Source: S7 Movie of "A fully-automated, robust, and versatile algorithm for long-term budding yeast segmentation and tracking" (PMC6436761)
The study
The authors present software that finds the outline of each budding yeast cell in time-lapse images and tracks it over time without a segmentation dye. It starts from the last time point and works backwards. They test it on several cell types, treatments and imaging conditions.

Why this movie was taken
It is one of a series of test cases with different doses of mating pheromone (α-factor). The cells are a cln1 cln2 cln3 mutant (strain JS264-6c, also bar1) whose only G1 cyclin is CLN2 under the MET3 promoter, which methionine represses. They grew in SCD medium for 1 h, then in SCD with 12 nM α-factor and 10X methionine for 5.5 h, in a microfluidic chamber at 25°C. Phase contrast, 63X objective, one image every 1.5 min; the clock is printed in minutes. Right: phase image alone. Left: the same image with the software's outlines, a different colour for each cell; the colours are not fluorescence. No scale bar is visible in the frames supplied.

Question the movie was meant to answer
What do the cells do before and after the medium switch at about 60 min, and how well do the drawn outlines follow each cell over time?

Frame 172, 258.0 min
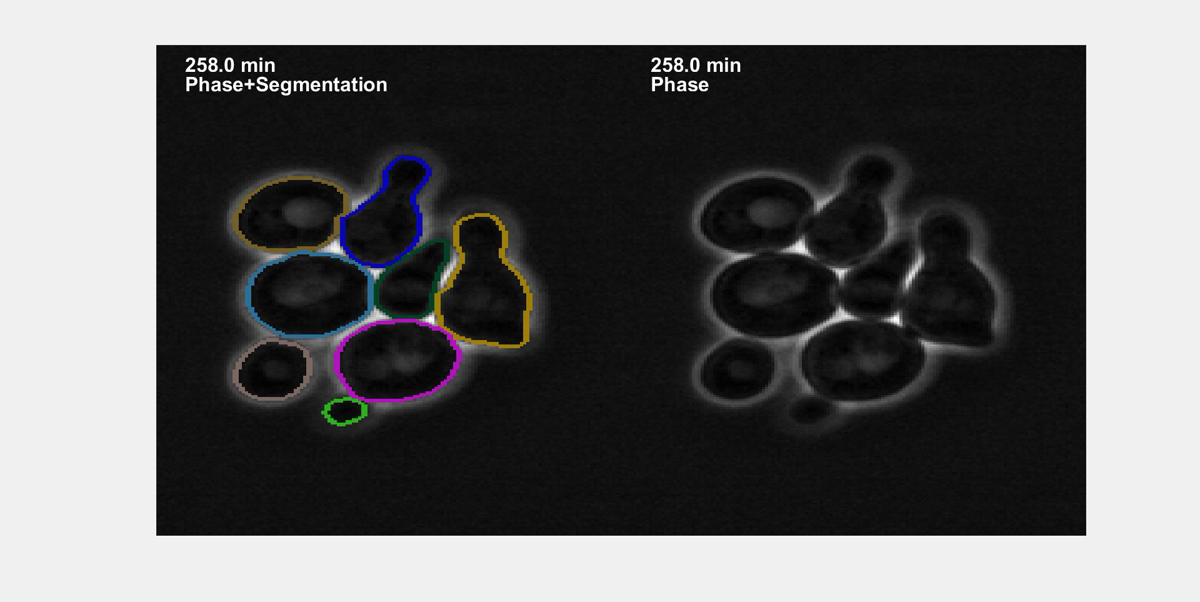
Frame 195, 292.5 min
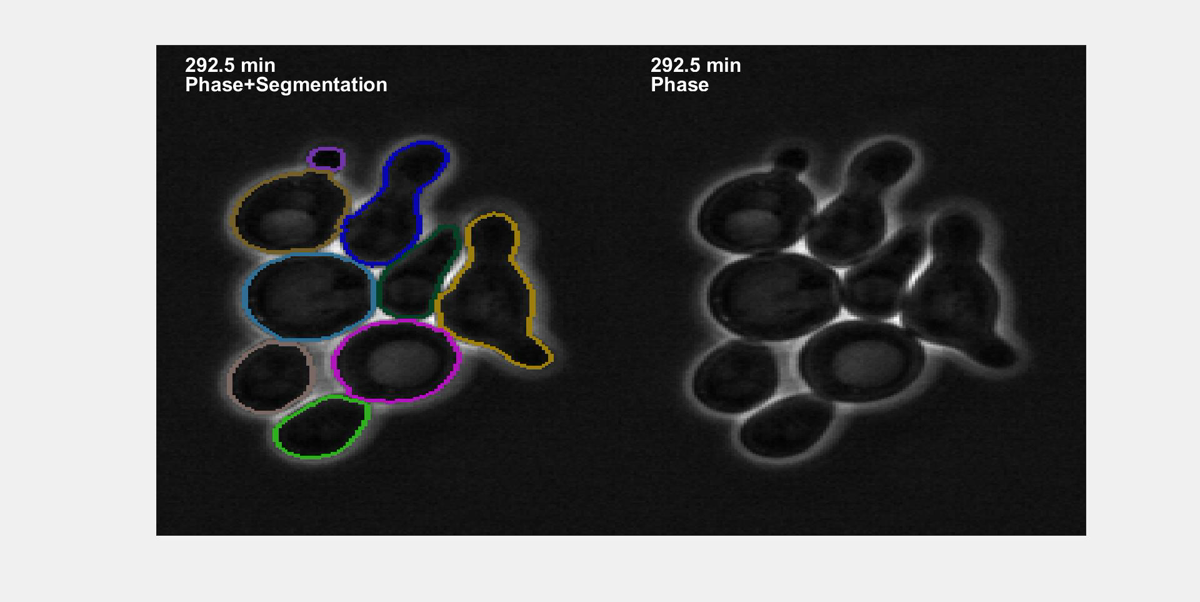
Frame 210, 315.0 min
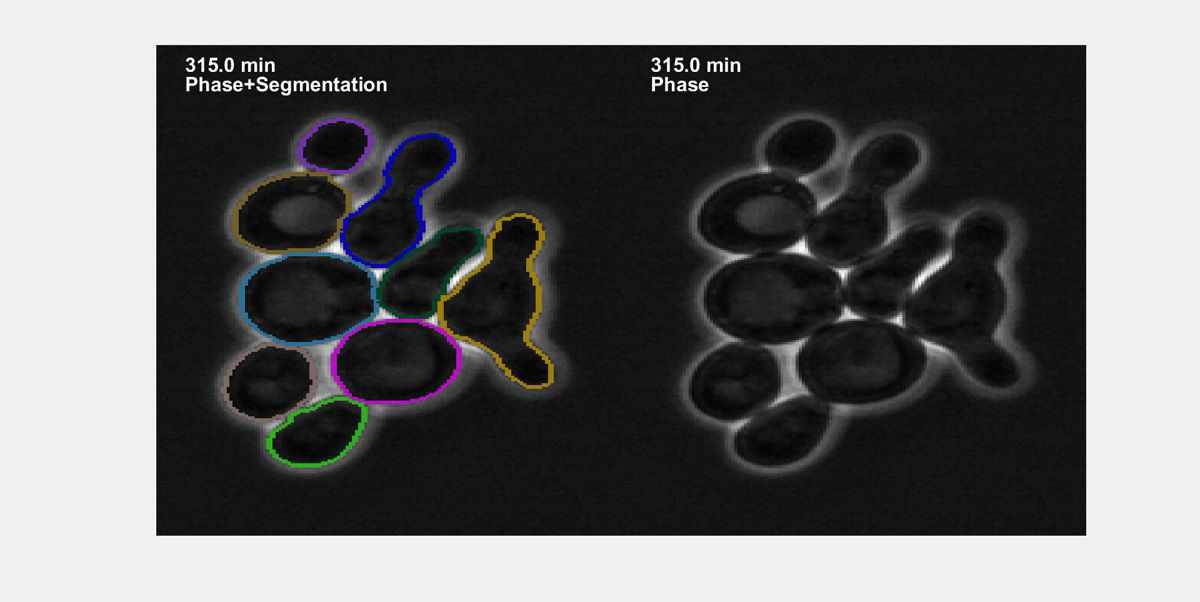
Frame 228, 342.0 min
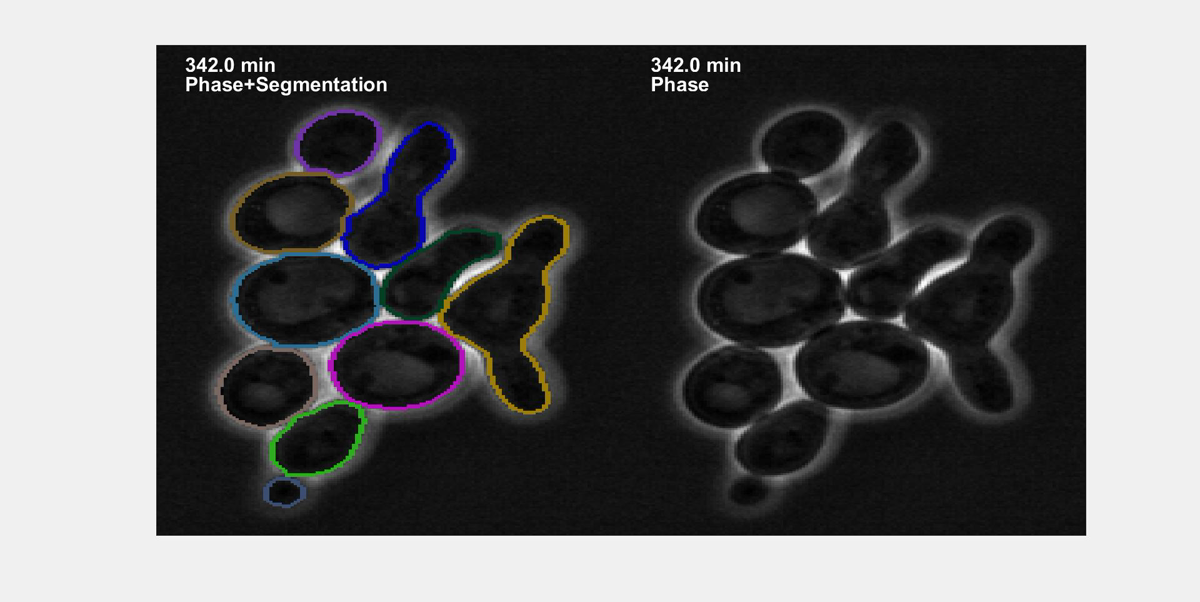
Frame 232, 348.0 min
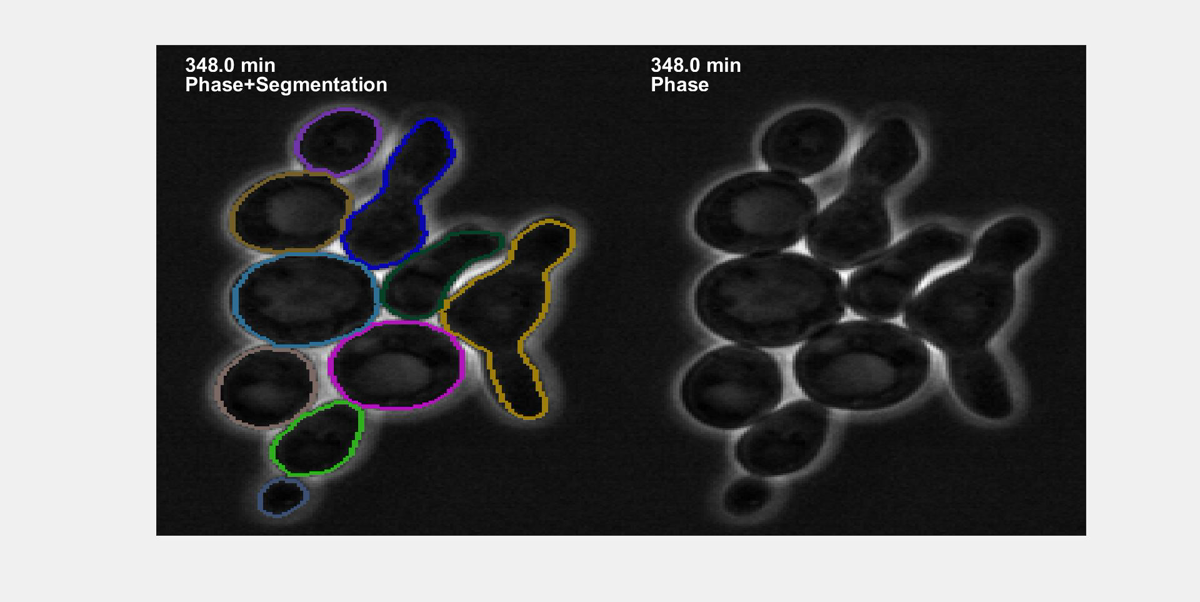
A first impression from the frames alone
Escape is a single cycle in one lineage but repeated in another, and the largest cell does not rebud as it grows. Seen: the larger original cell is the first to escape (bud by 232.5 min). It shows no further bud up to 388.5 min, about 155 min later, although its outline grows by roughly a third to a half by eye. Its bud enlarges but never buds. The smaller cell's daughter escapes later (250.5 min), yet her lineage adds two more buds (328.5 and about 361 min). Established: before the switch, the larger cell's two buds appeared roughly 50 min apart. Inference: the block is not simply wearing off with time, and size alone does not set re-entry, because the cell already exceeds the size at which it first escaped. The larger cell may have re-arrested while the other lineage adapted. The notes stress escape, not this re-arrest.

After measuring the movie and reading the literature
Escape from arrest can be one cycle only
Yeast deprived of their normal division trigger can slip through one division and then stop budding: in this movie only one of three escaping cells budded again, and uneven repetition was also seen without the mating signal.

The cause of the difference cannot be tested in these phase movies: there is no nuclear, Whi5 or CLN2 marker, and the no-pheromone cells escape too late to match the longest waits here.

The observation itself stands. At 12 nM, 3 of 6 cells escaped after the switch and 1 of those 3 rebudded. The larger original cell budded at about 228 min and not again by 388.5 min. Magenta budded at 249 and about 359 min, and her bud budded at 327 min. Meanwhile the larger cell's area grew by about 49%.

Growth gives a partly independent check. In 5 of 5 post-switch buddings with a tracked mother, the mother stopped enlarging, then resumed if followed long enough. The larger cell stopped once and resumed by 276 min without a second stop. A hidden bud or one long budded phase is therefore unlikely; return to G1 is inferred. Partial dips without a bud do occur in other cells, so only full stops count.

The lineage contrast is weaker than first stated. The larger cell's pre-switch daughter also escaped, at about 283.5 min, but was followed too briefly to judge. A shmooing cell ended larger by outline and never budded. Size alone does not set re-entry, since green budded at about 4,000 pixels while pink at 6,650 did not. First escapes did fall in a narrow size range (6,307-7,589), so size may still matter for them.

The 0 nM arm also received methionine by Methods. Its first escapes come at about 228-240 min, as here, and 2 of 3 usable mothers rebudded, after about 87 and 100 min; 2 of 4 first daughters budded. Uneven repetition thus occurs without pheromone. Weak residual Start activity, tried afresh in each G1, is my preferred reading. Arrest in the next G1 is already reported for this strain design (PMC2797597).

Against that reading, pheromone may prolong the second arrest: of four alpha-factor escapers followed at least 110 min, only 1 rebudded, the others waiting 160, 189 and 219 min. The numbers are too small to decide. First escape at 9 and 6 nM was earlier than at 0 nM, so timing follows no simple dose order.

The source paper does not discuss escape in the passages read, but Fig 10 plots births resuming after a gap, without mothers. Published memory of failed courtship (PMC9917509) keeps mothers cycling; three of these four did not, though they lack normal cyclins. I rate this a modest new case of known re-arrest.

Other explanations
1. Alpha-factor lengthens the second arrest on top of Cln loss (about 40%, compatible with the main explanation). For: 3 of 4 alpha-factor escapers followed at least 110 min did not rebud (160, 189, 219 min); Fig 10 shows far fewer late births with alpha-factor. Against: small n, one field per dose, S3 escapes too late for equal follow-up.

2. Lineage-specific adaptation or memory (about 10%). For: magenta and her bud both cycle; first daughters often inherit the refractory state (PMC9917509). Against: n = 1 lineage; uneven rebudding without pheromone; published memory stays in the mother, whereas 3 of 4 mothers here stopped.

3. Hidden second bud on the larger cell (about 7%). For: crowded on most sides, dark patches inside. Against: nothing emerges in close views and growth never stops again, against 5 of 5 stops in seen buddings.

4. One long budded phase (about 5%). Against: growth resumes by 276 min, about 48 min after emergence. Not excluded without a marker.

5. Size alone sets re-entry: contradicted for re-entry (cyan 11,298 px and pink 6,652 unbudded, green budded at 4,016). But first escapes of the 3 round pre-switch cells fall in a narrow range (6,307-7,589 px), so a size influence on first escape remains possible.

6. The largest cell is unhealthy or too enlarged to cycle: possible, untested. Large vacuole and late dark granules, yet growth continues at about 1,900-2,400 px/h.

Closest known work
Nearest: PMC2797597 (Charvin 2010, opened in part). Same: cln1,2,3 mutant with MET3pr-CLN2, single-cell time-lapse, blocked pre-Start in methionine; cells that pass Start divide and arrest in the next G1 from CLN deprivation. Left as new: the first cycle is a spontaneous late escape rather than a CLN2 pulse, pheromone is present, and relatives differ in rebudding (1 of 3 escapers in S7).

PMC9917509 (Whi3 memory and septins, opened in part). Same: bar1 cells escape 7 nM pheromone; about 50% of first daughters inherit the refractory state. Differs: its mothers stay refractory for life and have their G1 cyclins; here most escaped mothers stopped.

PMC6436761 (source, opened). PMC5349228 and PMC4016136: found by search, not opened.

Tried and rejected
Hidden bud and long budded phase: tested with close views and growth stops (5 of 5 seen buddings show a stop). Size-only and lineage-only readings tested against tan, green, pink and yellow cells. Colour-only outline tracking failed for hue-sharing cells, so left-minus-right panel differencing was used; bright gaps tracked as false objects were ignored. The dark green cell could not be tracked (4 frames). In S3, outlines lying in halo gaps and several crowded buds have uncertain mothers, so only 3 mothers were used for rebudding; a fourth (magenta outline, first bud about 240 min) has a second growth stop from about 312 min and a possible second bud near 294 min, left out as uncertain. S4 was sampled coarsely. Further literature searches gave no closer case.

